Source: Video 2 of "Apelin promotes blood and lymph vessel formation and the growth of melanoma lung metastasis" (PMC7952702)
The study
The authors stably transfect mouse B16 and human A375 melanoma cells with an apelin-encoding or a control vector, and test what apelin, a secreted peptide ligand of the APJ receptor, does to cell behaviour in culture, to lung metastases in mice and in patient plasma.

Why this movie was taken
It belongs to the 2D migration assay. Left panel: A375-Mock (control vector). Right panel: A375-Ap (apelin-overexpressing). Cells were seeded at 90 cells/mm² on a collagen I-coated surface in small wells. Imaging is label-free phase contrast with a 10x objective, at 37 °C and 5% CO2; there is no fluorescent marker. Images were taken every 10 min for about 3 days; the printed clock runs from 0 h to 75 h. Scale bar 100 µm. In the assay, cell speed was measured by particle image velocimetry within cell-occupied areas.

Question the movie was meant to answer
Does apelin overexpression affect how A375 cells move on a collagen I surface, and if so, how?

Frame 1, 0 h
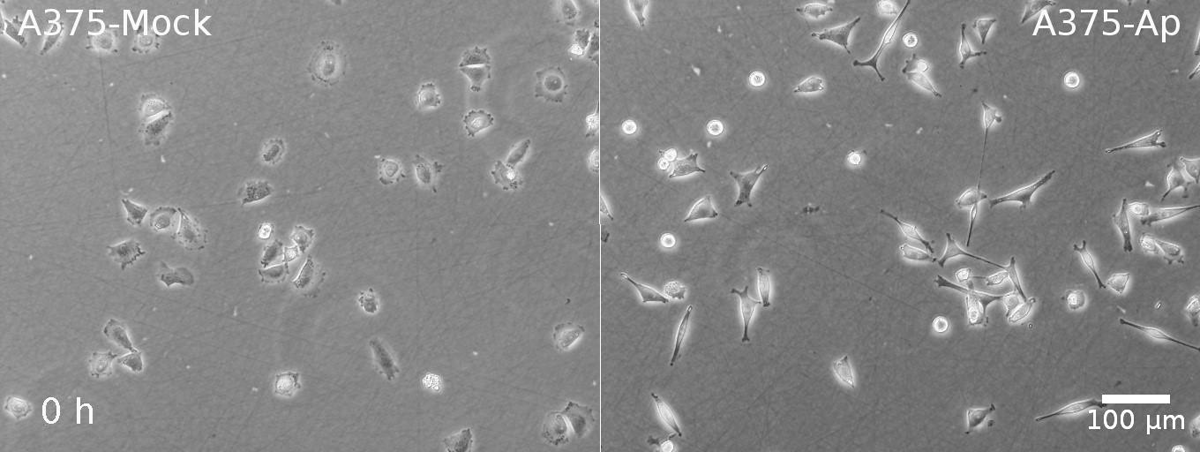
These are human melanoma cells crawling as individuals on collagen I. They normally grip it through integrins such as α2β1, push out actin-driven protrusions at the front, and pull the rear in by actomyosin contraction. Both lines carry a stable vector, but only A375-Ap overexpresses apelin, a secreted peptide that could act back on its producer or on neighbours through APJ, a G-protein-coupled receptor linked in other cell types to PI3K/Akt and ERK signalling. The movie asks whether that changes how the cells move; at this sparse density they have open substrate to cross.

The two populations already differ in shape. Most Mock cells have spread in many directions, with a thick cell body ringed by a thin margin of short spikes, so few show a clear front and rear. Many A375-Ap cells are polarised spindles or tripods, with forked or blunt ends and thin processes, one well over 100 µm long, which may be trailing tails still stuck to the collagen. Scattered round, phase-bright A375-Ap cells are poorly attached, dividing or dying; one frame cannot say which. Elongation suggests directional crawling but does not show speed, and the shape difference could reflect apelin, different attachment progress or line-to-line variation.

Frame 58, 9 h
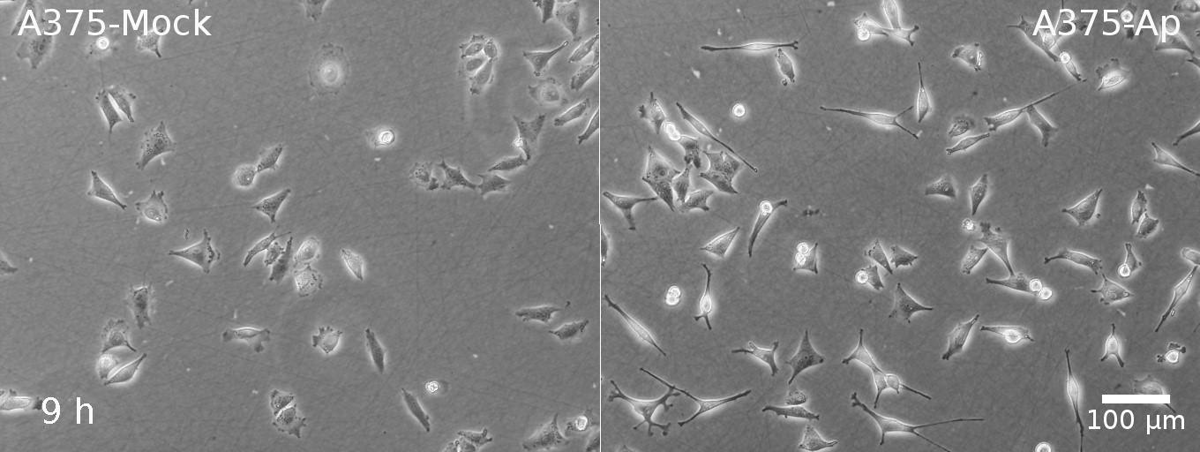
The A375-Ap population is redistributing across the collagen much faster than Mock. The loose Ap cluster has dispersed and another group has gathered elsewhere, while several Mock cells, including one large, flat, round cell, have stayed almost in place for 9 h. Ap cells also keep changing shape: long processes appear and shorten, as expected if fronts extend and stuck tails release repeatedly, probably through faster adhesion turnover and contraction. Not all Ap cells are fast, since one side-by-side pair, possibly sisters, barely moved over the last 3 h.

Many Mock cells have now become spindles or triangles, so the initial shape gap was partly a difference in spreading or polarisation stage. They can polarise, but convert this into less travel. Apelin-APJ signalling could account for that, though clonal differences could too.

Rounded cells forming bright doublets in both lines indicate division, so some of the initial round Ap cells were probably mitotic. Cell numbers have risen in both panels.

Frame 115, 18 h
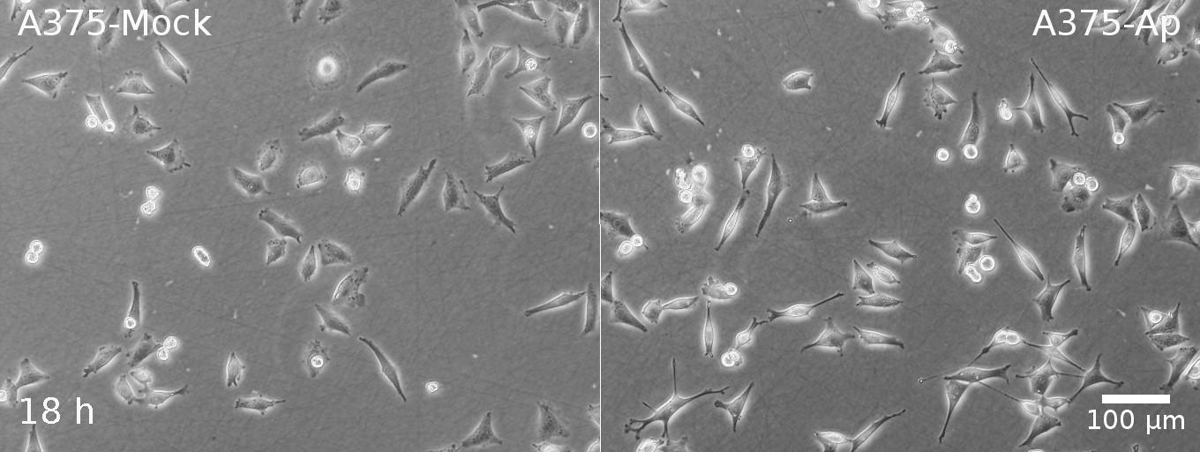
A375-Ap cells keep exploring the collagen. Between images about 1.5 h apart many swap positions so completely that they can't be matched, whereas many Mock cells remain traceable for hours. The large, flat, round Mock cell still hasn't left its spot after 18 h. Mock is not immobile: its curved chain of cells loosened, and more of its cells are now spindles.

Ap contacts are mostly brief. Cells line up in chains or touch by long processes, then separate, so cell-cell adhesion is probably too weak to hold them. The large Ap group shed members, leaving a compact, phase-bright clump that may be poorly attached or dying.

Long processes do not guarantee travel. A many-armed Ap cell, probably the same one throughout, stayed in one neighbourhood for 9 h, as expected if competing fronts pull against each other. A few small Ap groups also lingered for 3-4 h.

Bright doublets indicate continued division in both lines, and the rising cell density will increasingly limit free paths.

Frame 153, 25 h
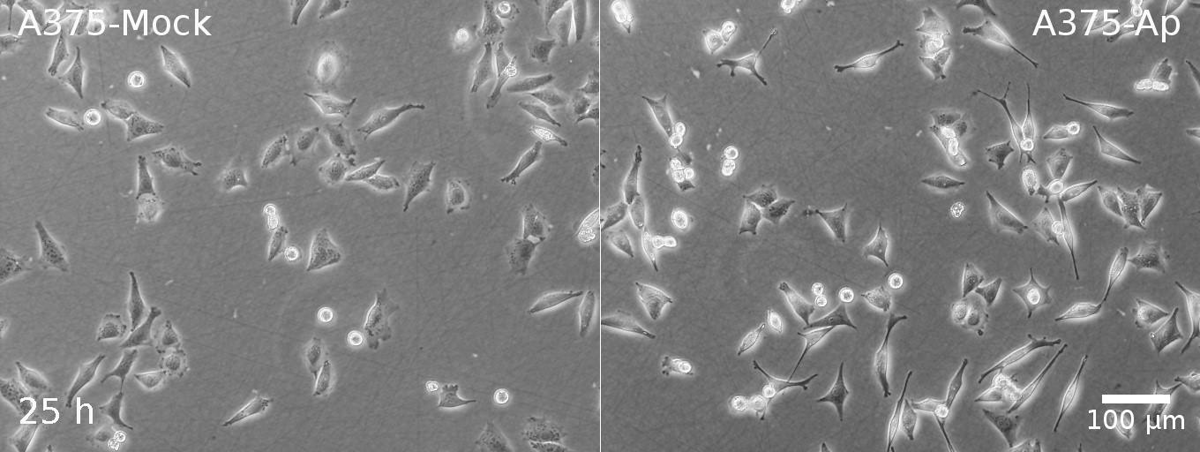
A375-Ap cells still crawl about four times faster than Mock (roughly 20 against 5 µm/h), but not all are leaving their places. About 40% of the Ap cell area no longer matches itself an hour later, against about 15% for Mock, so the population mixes fast movers with residents. Many Mock cells hold their positions for the whole 7 h, including the large, flat, round cell, the spindle pair near the Ap border and the lower-left group. That group's persistence fits weak crawling or stable contacts. Ap processes still lengthen past 100 µm and vanish, consistent with repeated extension and release.

The slow Ap minority is clearer now: two close-packed groups stay near the same spot throughout. Division may create some pauses. In one Ap group, a bright doublet flattened within about an hour into neighbours that stayed together for the next 2 h, probably sisters rebuilding adhesions. Mock doublets also re-spread near where they divided.

Not every bright cell is mitotic. One Ap cell rounded up, then turned grainy for about 2 h, suggesting apoptotic blebbing. Another round body sat on a spread Ap cell for about 6 h, too long for ordinary mitosis.

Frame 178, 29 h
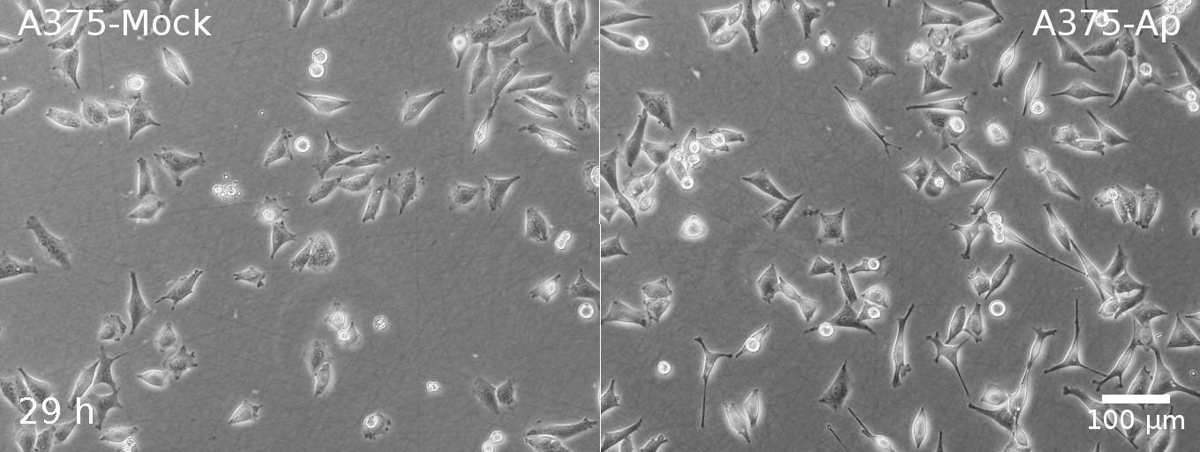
A375-Ap cells keep crawling and rearranging, and one now shows how its long processes can form. The body advances away from a group while its rear stays attached there, drawing out a tail about 150 µm long that is still there at 29 h. This supports the trailing-tail idea: the front outruns rear release. Another long process vanished within about an hour, so release is probably abrupt once contraction overcomes adhesion. Nearby, four Ap cells stay put as two pairs, while a neighbour that rounded up beside them has stayed in place for about 2 h, possibly in slow mitosis.

Many Mock spindles and the lower-left group again hold position. A broad, flat Mock cell, probably the one followed since the start, rounded up and became a doublet by 27 h, so its stillness did not mean it was dying.

The grainy Ap cell ended up on a spread neighbour, either stuck or being engulfed. A Mock cell also rounded and turned grainy, so probable death is not unique to Ap.

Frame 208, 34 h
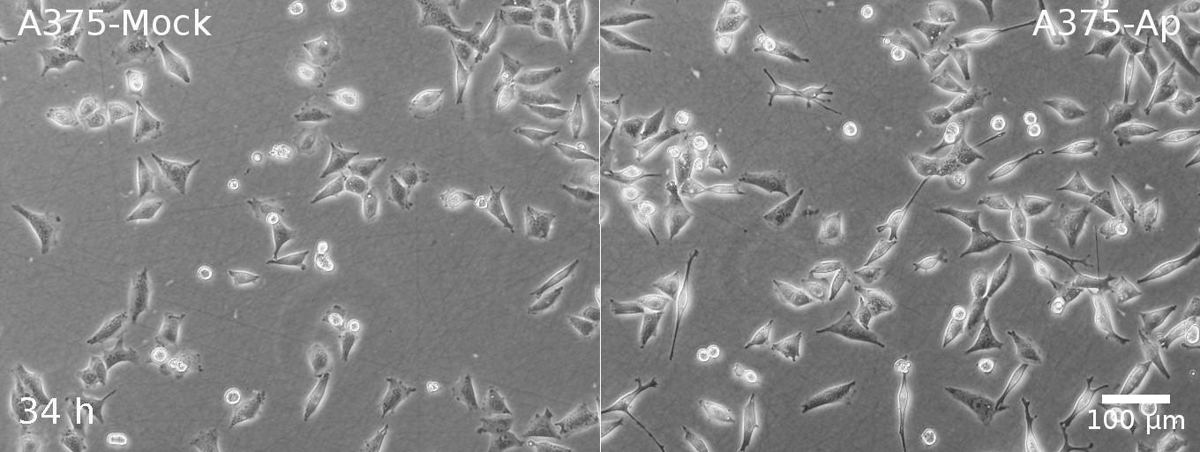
The long Ap tail did release: its anchor at the neighbouring group let go almost at once after 29 h, but its tip then gripped the collagen again a little short of the group. At about 30 h that tip broadened into a forked front, and within about another hour the body had moved nearly 100 µm into it, drawing a new tail on the opposite side. A trailing process can therefore become the new front, probably because the better-anchored end wins when the cell contracts.

The rounded Ap cell beside the stationary pairs was indeed mitotic. It formed a doublet, and within about another hour the probable daughters had flattened into a row with the neighbouring pair. A bright cluster nearby also gave way to spread, long-armed cells. Some now touch in a chain, and its core has stayed for about 2-3 h, so elongation again doesn't guarantee travel. Contacts, crowding or opposing traction may be holding them.

Elsewhere Ap cells still move about four times faster than Mock, although many of them also hold their places. Mock's triangular cell, its spindle neighbours and the small upper row barely move over 5 h, so the motility difference persists despite these slow Ap cells.

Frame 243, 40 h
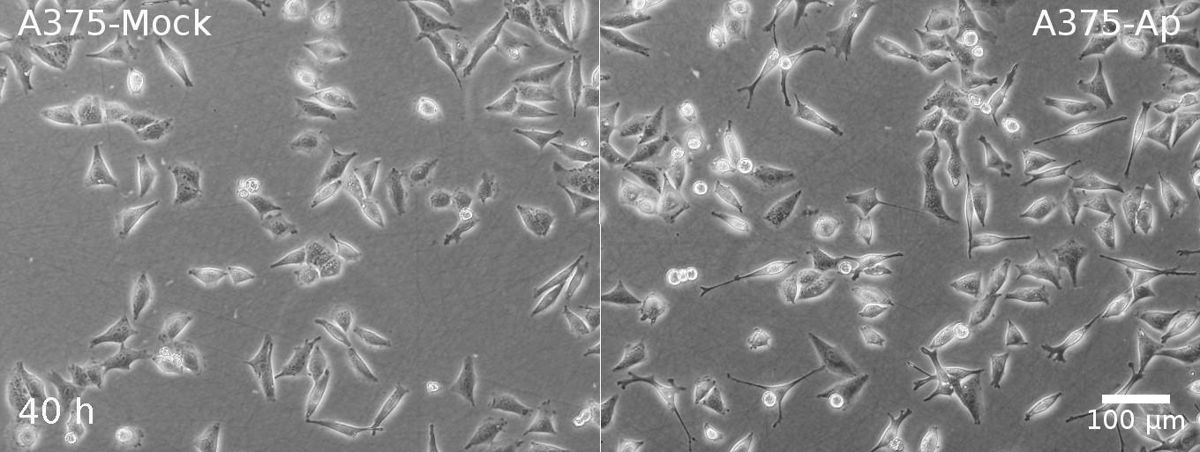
The motility difference persists, though the populations overlap. A Mock cell near the left edge sat almost still until about 36-37 h, then crawled roughly 100 µm by 40 h. Mock cells therefore can migrate, and apelin, if responsible, may raise how often or how long cells move rather than switch on the ability to move.

Most Mock cells remain local. The triangular cell rounded up at 35 h, probably to divide, and the flattened cell or cells stayed on that spot. A round Mock cell re-spread against its neighbour by 36 h, and the pair then stayed end to end for 4 h.

A375-Ap cells have slowed to roughly 15 µm/h as they fill more of the surface, still several times Mock's speed, and only about a third of their area changes hands within an hour. One spindle stretched to nearly 190 µm by about 36 h and had gone from there within about half an hour. Ap cells also divide quickly: one was round at 35 h and a doublet at 36 h, with probable daughters spread by 37 h. A nearby Ap group held its place for all 6 h beside a persistently round cell, too long for ordinary mitosis.

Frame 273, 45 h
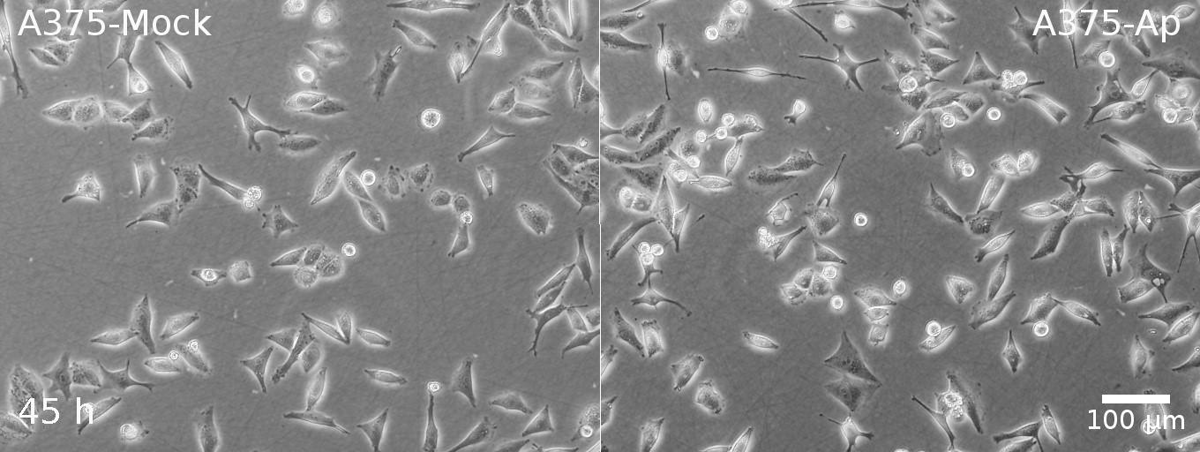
Many of the bright round A375-Ap bodies now look like passengers rather than mitotic cells. One stays on a long spindle for about 3 h while its carrier moves and changes shape. A trio in open space persists as spheres for 5 h; from about 42 h it is associated with a spread, long-tailed cell and appears to shift with it. That is too long for ordinary mitosis, so these are probably weakly attached cells sticking to, or being pulled by, neighbours that grip collagen. Another sphere, probably the same one seen since 41 h, turned grainy by 44 h, suggesting apoptotic blebbing. Round doublets alone are therefore weaker evidence of division than earlier notes implied; they need to flatten into daughters.

Spread Ap cells keep moving several times faster than Mock (about 16 against 3-4 µm/h), yet about two-thirds of their area still matches itself an hour later, so fast movers now work among many residents. Most Mock cells remain local, but one star-shaped Mock cell crawled more than 100 µm between 42 and 45 h, again showing that Mock cells have working motility machinery but use it less often. The end-to-end Mock pair stayed together but partly retracted.

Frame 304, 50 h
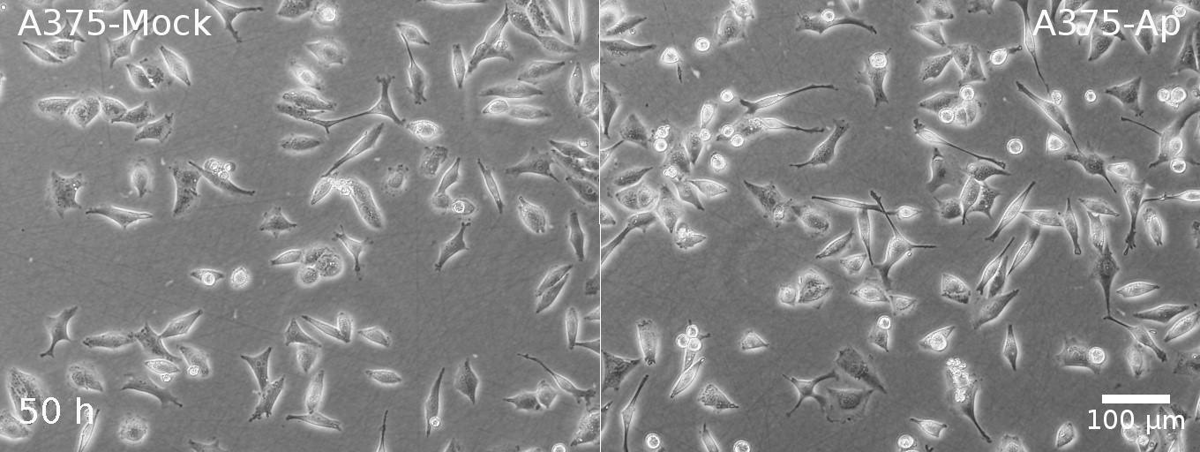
A375-Ap cells continue to reshape and reposition within hours. What is probably one broad Ap cell became multi-armed, then a spindle, then T-shaped while travelling nearly 200 µm, whereas a nearby trio stayed together from about 47 to 50 h. Another Ap cell was linked by a process of about 100 µm to a body carrying a sphere; by 49 h the link was lost, and the remaining process then shortened, consistent with adhesion release followed by contraction.

One isolated Ap sphere flattened into a spindle within about 1-2 h, so some round cells are viable and can still grip collagen. Two others stayed on a spread group for all 5 h, supporting the passenger idea.

Most Mock cells remain local, but the star-shaped one crawled nearly another 200 µm, drawing out a long, thin rear process. Long tails therefore accompany migration in both lines; apelin may make such episodes more frequent.

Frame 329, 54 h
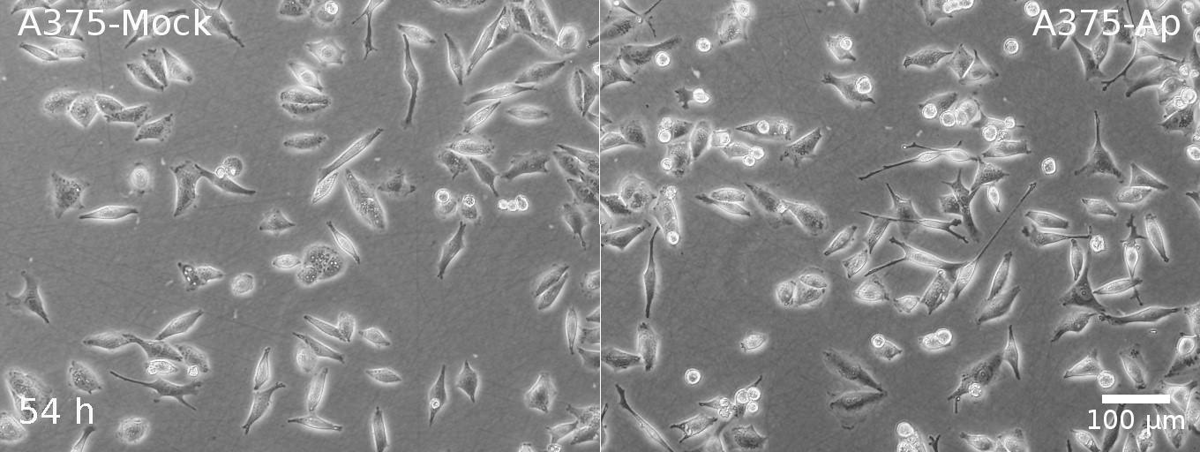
Two A375-Ap cells now show that what happens to a long process depends on which end keeps its grip. In one, the rear tip stayed fixed on the collagen for all 4 h while the body crawled roughly 100 µm away, thinning the rear into a tail of about 140 µm that still holds at 54 h. The front can therefore outrun rear release for hours. In the other, a trailing process reached roughly 250 µm by about 52-53 h, and then the front let go instead. The body rounded and was drawn back about 200 µm along its own process to the old rear tip within about an hour, the last 80 µm or so in about ten minutes, as expected if actomyosin contraction recoils a cell onto its remaining anchor.

Reshaping need not mean travel. A dark Ap cell extended a long arm but ended almost where it began, and a compact Ap pair also held its place. A sphere-bearing Ap cell stretched out, then shortened with spheres still attached, supporting the passenger idea.

Most Mock cells stayed local. The star-shaped Mock migrant crawled largely out of view, trailing its own tail, so the difference still looks like how often cells travel.

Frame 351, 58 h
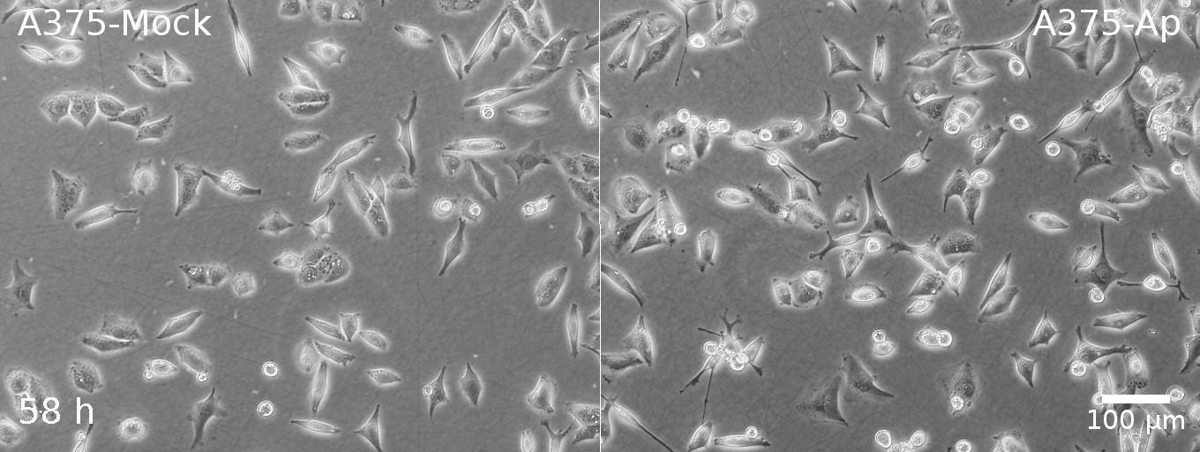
A375-Ap cells are still remodelling their grip, and the anchored tail of the long-tailed cell was not a settled rear. The process shortened while the body moved back about 70-90 µm toward the old anchor by 56 h, drawing out a new process on the opposite side. Front and rear can therefore swap, perhaps because a firm anchor lets contraction pull the body toward it.

The passenger idea gains support. A many-armed Ap cell carried several round bodies roughly 90 µm, mostly after 56 h, trailing thin processes, and probably collected another sphere nearby. Shape change alone still doesn't mean travel: a dark Ap cell went from long-tailed to spindle to star almost in place, and a spindle pair stayed together.

Most Mock cells remain local, but two crawled roughly 80-90 µm, so the difference is still one of frequency. Two neighbouring Mock spindles rounded up one after the other by 58 h, possibly sisters entering mitosis; no flattened daughters are visible yet. Other Mock spheres near the Ap border have stayed round since about 55 h, so detached cells that linger are not peculiar to Ap.

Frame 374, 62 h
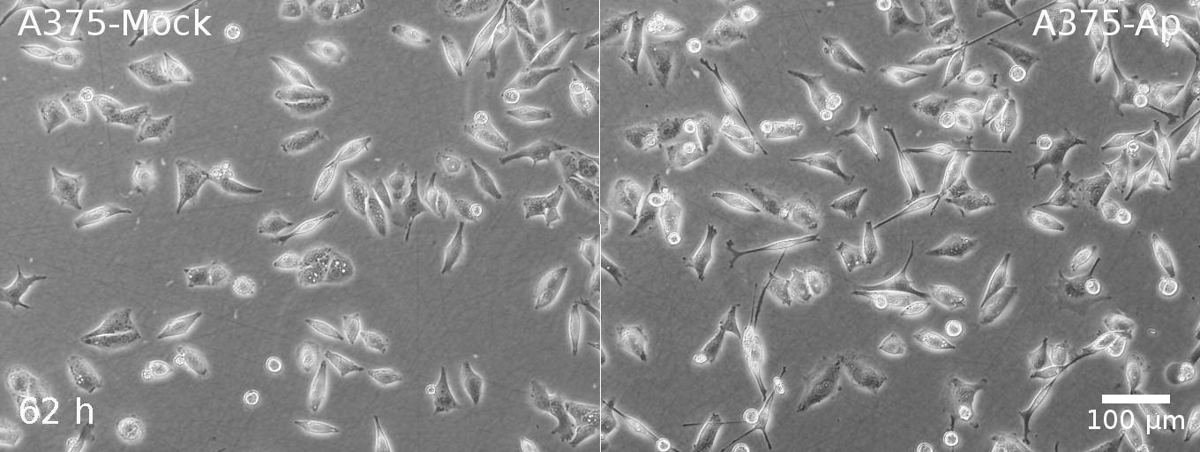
A375-Ap cells can stay linked while pulling apart, then separate quickly. As one moved away from its neighbour, a link stretched past 100 µm by about 60 h. By 61 h it had parted, leaving two separate spindles, probably because traction on collagen exceeded a weak cell-cell contact or tail grip. Even so, a compact Ap trio nearby stayed together for all 4 h.

The many-armed Ap carrier stretched into a long-tailed form, briefly touched this chain, and by 62 h elongated cells with few spheres occupied its site. Some "passengers" may therefore have re-spread rather than died, though detachment is also possible.

Most Mock cells remain local. One, however, stretched to nearly 200 µm around 59 h and shifted its body roughly 100 µm before shortening, so Mock cells can use the same extension-release cycle. A round Mock doublet flattened near its spot by about 60-61 h, but it had been round since about 55 h, so this is better read as detached cells regaining grip than as a simple division. The two Mock spindles that rounded up by 58 h are still two smooth spheres at 62 h, shifting slightly over the collagen. Four hours without dividing is too long for ordinary mitosis, so they have probably lost adhesion.

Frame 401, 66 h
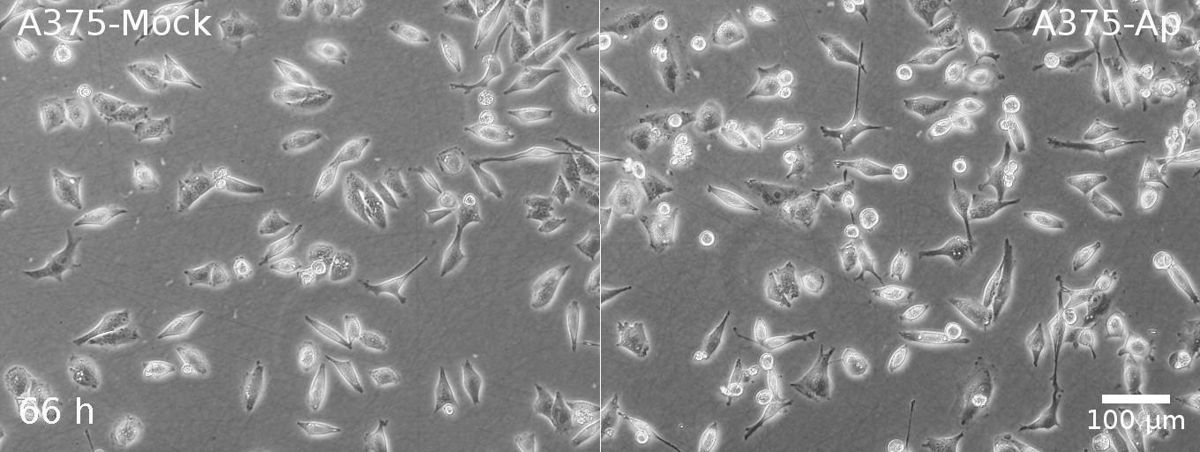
A375-Ap cells keep cycling between weakly attached and spread states. A long spindle linked to a sphere-bearing cell disappeared by about 65 h as at least five round bodies gathered beside it. By 66 h forked, spread cells occupied that site, with fewer spheres. Re-spreading probably explains part of this, supporting the 62 h idea that passengers can be viable, though some may simply have been carried off. A star-shaped Ap cell elongated into a fork-ended spindle by 65 h, then its body shifted to the forked end, drawing out a tail over 100 µm long, as expected when the front wins the grip and the rear lags. The compact Ap trio next to the sphere cluster still stayed together.

Round Mock cells can recover too. One of the two spindles that had rounded up by 58 h was still a sphere at 64 h, about 6 h later, then flattened within half an hour into a single spread cell that became a spindle by 65 h, without dividing. Its partner left its place at about 63-64 h, probably floating off, while another Mock sphere higher in the field also flattened at about 64 h. Loss of adhesion is therefore reversible in both lines. Most Mock cells remain local, but one dark cell probably left its row and crawled over 100 µm, and the star-shaped cell near the left edge moved about 60 µm.

